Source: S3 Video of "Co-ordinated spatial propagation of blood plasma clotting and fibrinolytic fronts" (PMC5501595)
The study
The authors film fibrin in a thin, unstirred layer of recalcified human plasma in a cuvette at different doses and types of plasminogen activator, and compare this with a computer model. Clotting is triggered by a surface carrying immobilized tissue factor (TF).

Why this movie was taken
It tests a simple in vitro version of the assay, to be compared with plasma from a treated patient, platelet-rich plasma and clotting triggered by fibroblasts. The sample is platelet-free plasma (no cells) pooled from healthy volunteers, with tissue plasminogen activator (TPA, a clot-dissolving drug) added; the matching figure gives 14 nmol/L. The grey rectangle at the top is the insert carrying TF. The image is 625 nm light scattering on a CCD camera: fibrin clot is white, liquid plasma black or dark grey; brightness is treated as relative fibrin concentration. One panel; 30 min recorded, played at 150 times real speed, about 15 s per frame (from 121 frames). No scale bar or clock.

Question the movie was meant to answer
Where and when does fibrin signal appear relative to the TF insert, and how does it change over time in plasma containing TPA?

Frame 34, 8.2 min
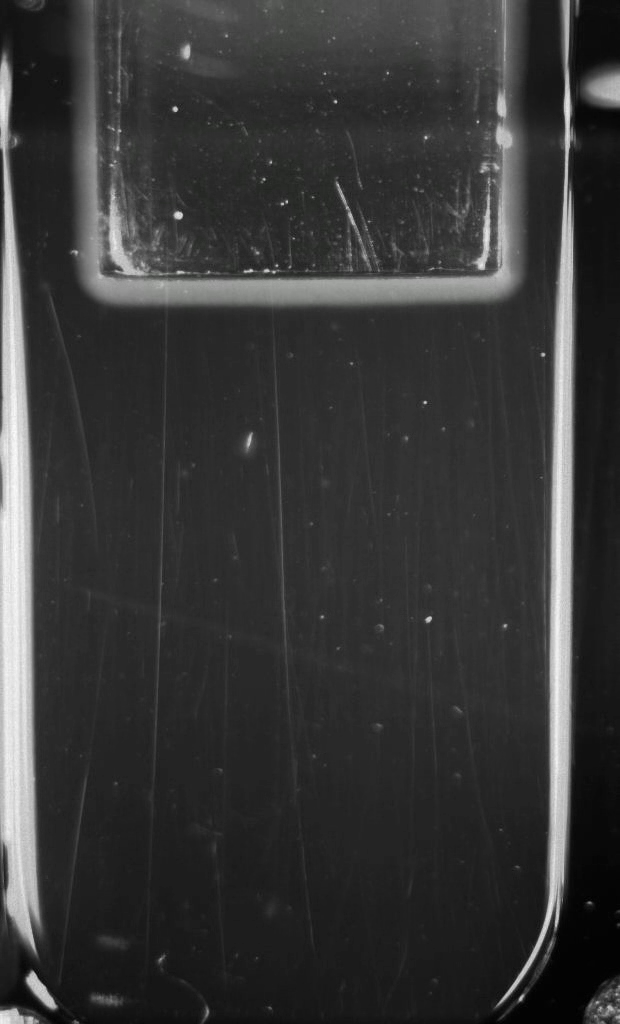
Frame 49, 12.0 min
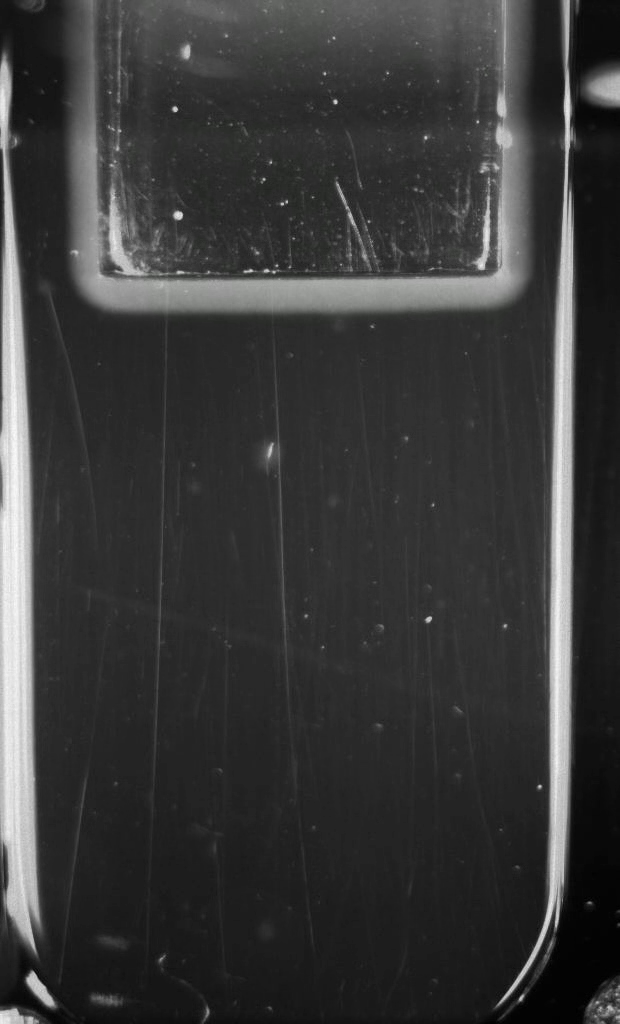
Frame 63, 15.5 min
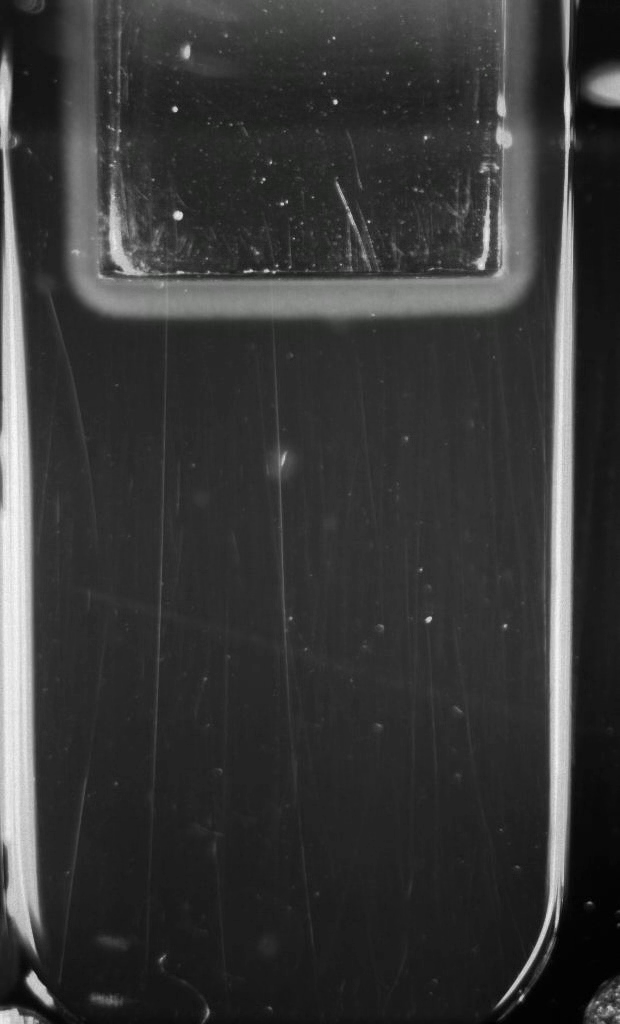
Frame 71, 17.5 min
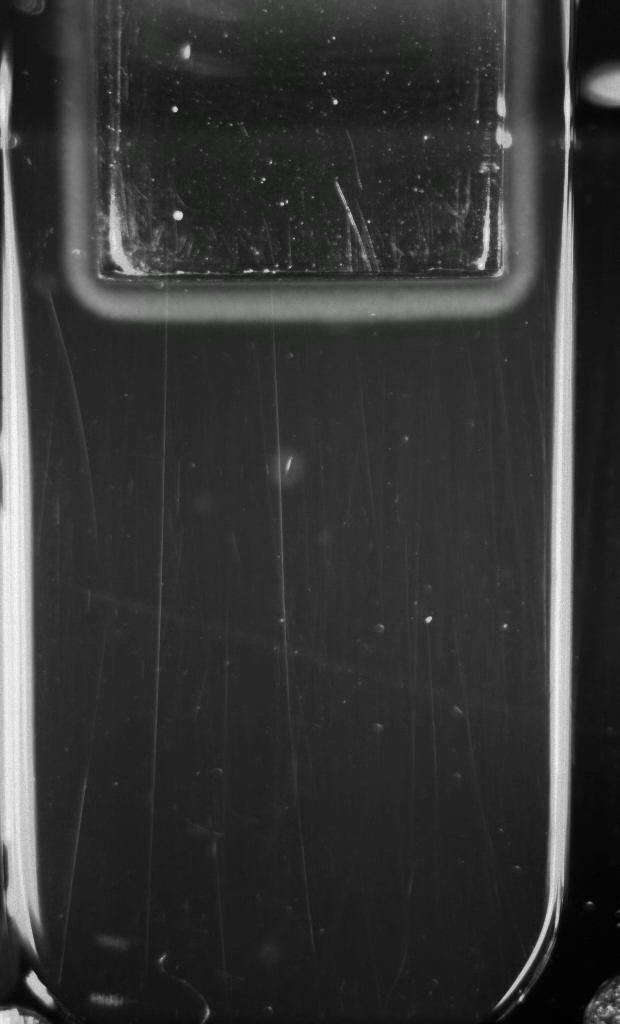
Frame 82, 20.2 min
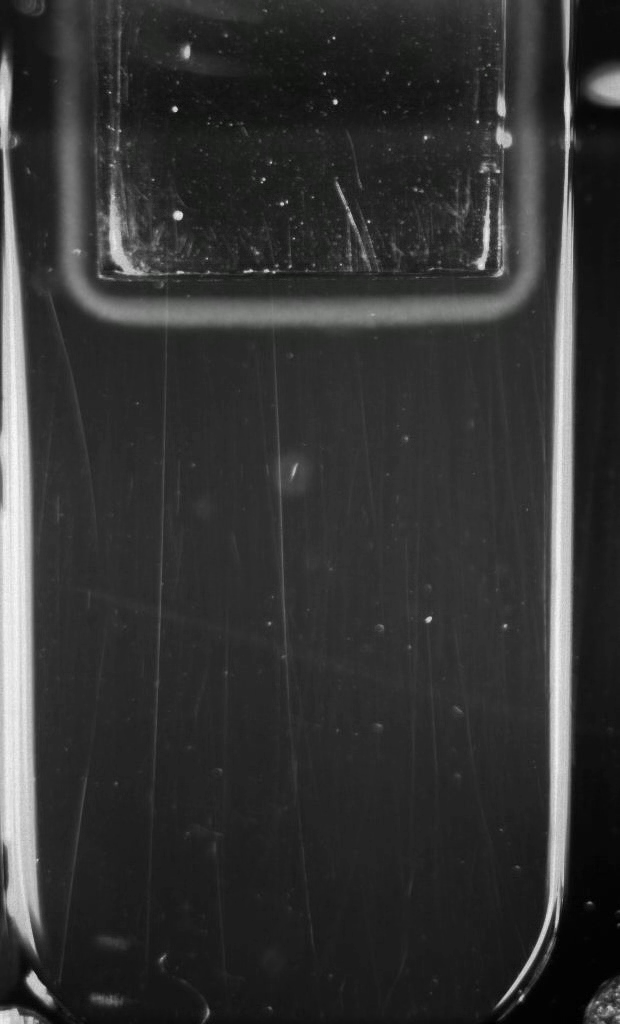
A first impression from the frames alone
Small clot absorbed by the front appears to leave an early-lysing notch in the travelling band. Seen: a faint spot appears ahead of the front at about 8 min, grows, and merges with the outer edge of the clot at about 15 to 16 min. From about 23 min onward the band carries a small irregular darker flaw or indentation at about the same place, while the band on either side is smooth. Inference: fibrin of the small clot formed several minutes before its new neighbours, so an age-based timer would remove it earlier, from the outer part of the band. This is a natural test separating fibrin age from an enzyme wave spreading out from the insert, because the wave alone would not clear the outer side first. Local fibrinogen use or a different network could also leave a flaw. The notes report the merger but not this later trace.

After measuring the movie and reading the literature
Early stray clot leaves weak patch in band
A tiny stray clot that formed ahead of the main clot was swallowed by it, and at that exact spot the travelling fibrin band later became dimmer and dissolved up to a minute earlier, about as much earlier as it had clotted, as if clearance were timed from when the local fibrin formed.

What could not be tested comes first. No movie has a stray clot in drug-free plasma, and only one event, in S3, allows timing. The cause is therefore inferred.

The plasma already contains the clot-dissolving drug. A stray clot ahead of the front asks whether clearance follows when local fibrin formed or its distance from the tissue-factor insert. The stray clot appears by 6 min, settles near x=340 and is absorbed at about 13.5-15 min. The patch is first about 10 levels brighter than same-row neighbours, then 14 darker, at the same column. It is not a scratch and the picture does not drift.

The first reader's picture needs correction. The outer edge is never eroded; the inner, dissolving edge is pushed outward by up to 1.9 px and the band's middle loses about 15%. The weak zone opens on the insert side and extends outward, which by itself would also fit a wave from the insert crossing weaker fibrin.

Timing is the better evidence. Measured at half of each pixel's own maximum, so that dimness does not bias it, clotting and loss are both early by 0.3 min at y=310, 0.5 at 312, 0.8 at 314 and 1.0-1.2 at 316. At y=318, however, clotting is 1.6 min early and loss only 0.9. A mixture of early and normal fibrin fits y 318-322 but underestimates the loss at y 324-328, so fibrinogen use or cleavage may contribute.

S4 is a partial repeat: a stray clot with a dim middle merges at 18 min, the band there falls to 27 against 33 and 40 on its flanks at 22 min, then rebounds above them by 25-27 min. A lasting flaw did not repeat. S1 and S2 have no such merger and no comparable notch.

Isolated stray clots support local lysis only in part: of eight profiled, two become measurable rings, two dim centrally without a ring, two do not clearly dim, one is hollow by eye but not by measurement, and one is too faint.

The authors state that plasmin forms on fibrin as soon as it appears. Their Fig 3 shows stray clots that I did not find discussed. Stray clots without drug are known from this assay. This is a small new example consistent with their mechanism, not proof; an age timer and a plasmin wave from the clot's own centre remain unseparated. Seeding TF beads at set distances, with and without TPA, would decide.

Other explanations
(a) Lysis wave from the insert crossing a weaker patch faster: 20%. For: the flaw opens on the inner side and moves outward. Against: the shift matches the clotting shift rather than only the weakness, and some isolated clots dim from the middle without any contact with the insert's band. S3 alone does not exclude it.
(b) Less fibrinogen left near the seed, or fibrinogen cleaved by plasmin from it: 12% as main cause, probably contributes. For: deficit exceeds the seed's own contribution at y 324-328; dark surround about -3 to -5 around the S6 stray clot, though S6 is platelet-rich, so platelet loss may explain it. Against: early conversion without loss would not lower total fibrin at one place, although inward transport to a neighbouring seed could.
(c) Different network scattering less light: 7%. The paper notes scatter also depends on fibre thickness. It could lower the peak but does not by itself predict equal timing shifts.
(d) Scratch, drift or compression: under 1%.
The earlier worry that a lower peak alone creates the early threshold crossing is removed for y 310-316 by half-maximum timing. An autonomous age timer and a plasmin wave from each clot's own centre are not separated.

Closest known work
Nearest: PMC5501595 (opened, source). Same: fibrin front followed by lysis, with lysis said to begin on fibrin as it appears. Left as new: one stray-clot event showing equal local advance of clotting and loss, and a merger hole in S4. PMC3909194 (opened passages): spontaneous clots in the same assay in platelet-free plasma, linked to contact-pathway-activating microparticles with factors IXa/XIa; its described assay has no TPA, and the passages read describe no lysis. PMC5547096 (opened passages): lysis front when TPA enters at a clot edge, speed dependent on network; here TPA is premixed. PMC7259734 (abstract opening only, not opened): microparticles and coagulation centres in plasma volume. Four searches gave no paper describing a stray clot leaving an early-lysing patch; the search covers titles and abstracts only.

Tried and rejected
Claim that stray clots in general hollow from the middle: narrowed. Eight isolated stray clots were profiled. Rim clearly brighter than centre in 2 by measurement (S4 lower, S6; rim minus centre 8.6-8.7, centre drop 42% and 40%). Centre fell without a dark centre in 2 (S3 fibre halo 25 to 13, S4 right 34%). No clear fall in 2 (S3 second spot 13%, S4 mid 17%). S4 upper has a dim middle by eye but my tracker followed its bright cap and found none. S3 third spot too faint. Even S6's profile was not smoothly hollow (centre 8 to 14 late).
Scratch, drift: rejected. Bright particle at x about 373 as cause: rejected, 33 px away. Outer side cleared first: rejected. S4 as a persistent notch: rejected, it rebounds. S5 late arc as the same effect: dropped.

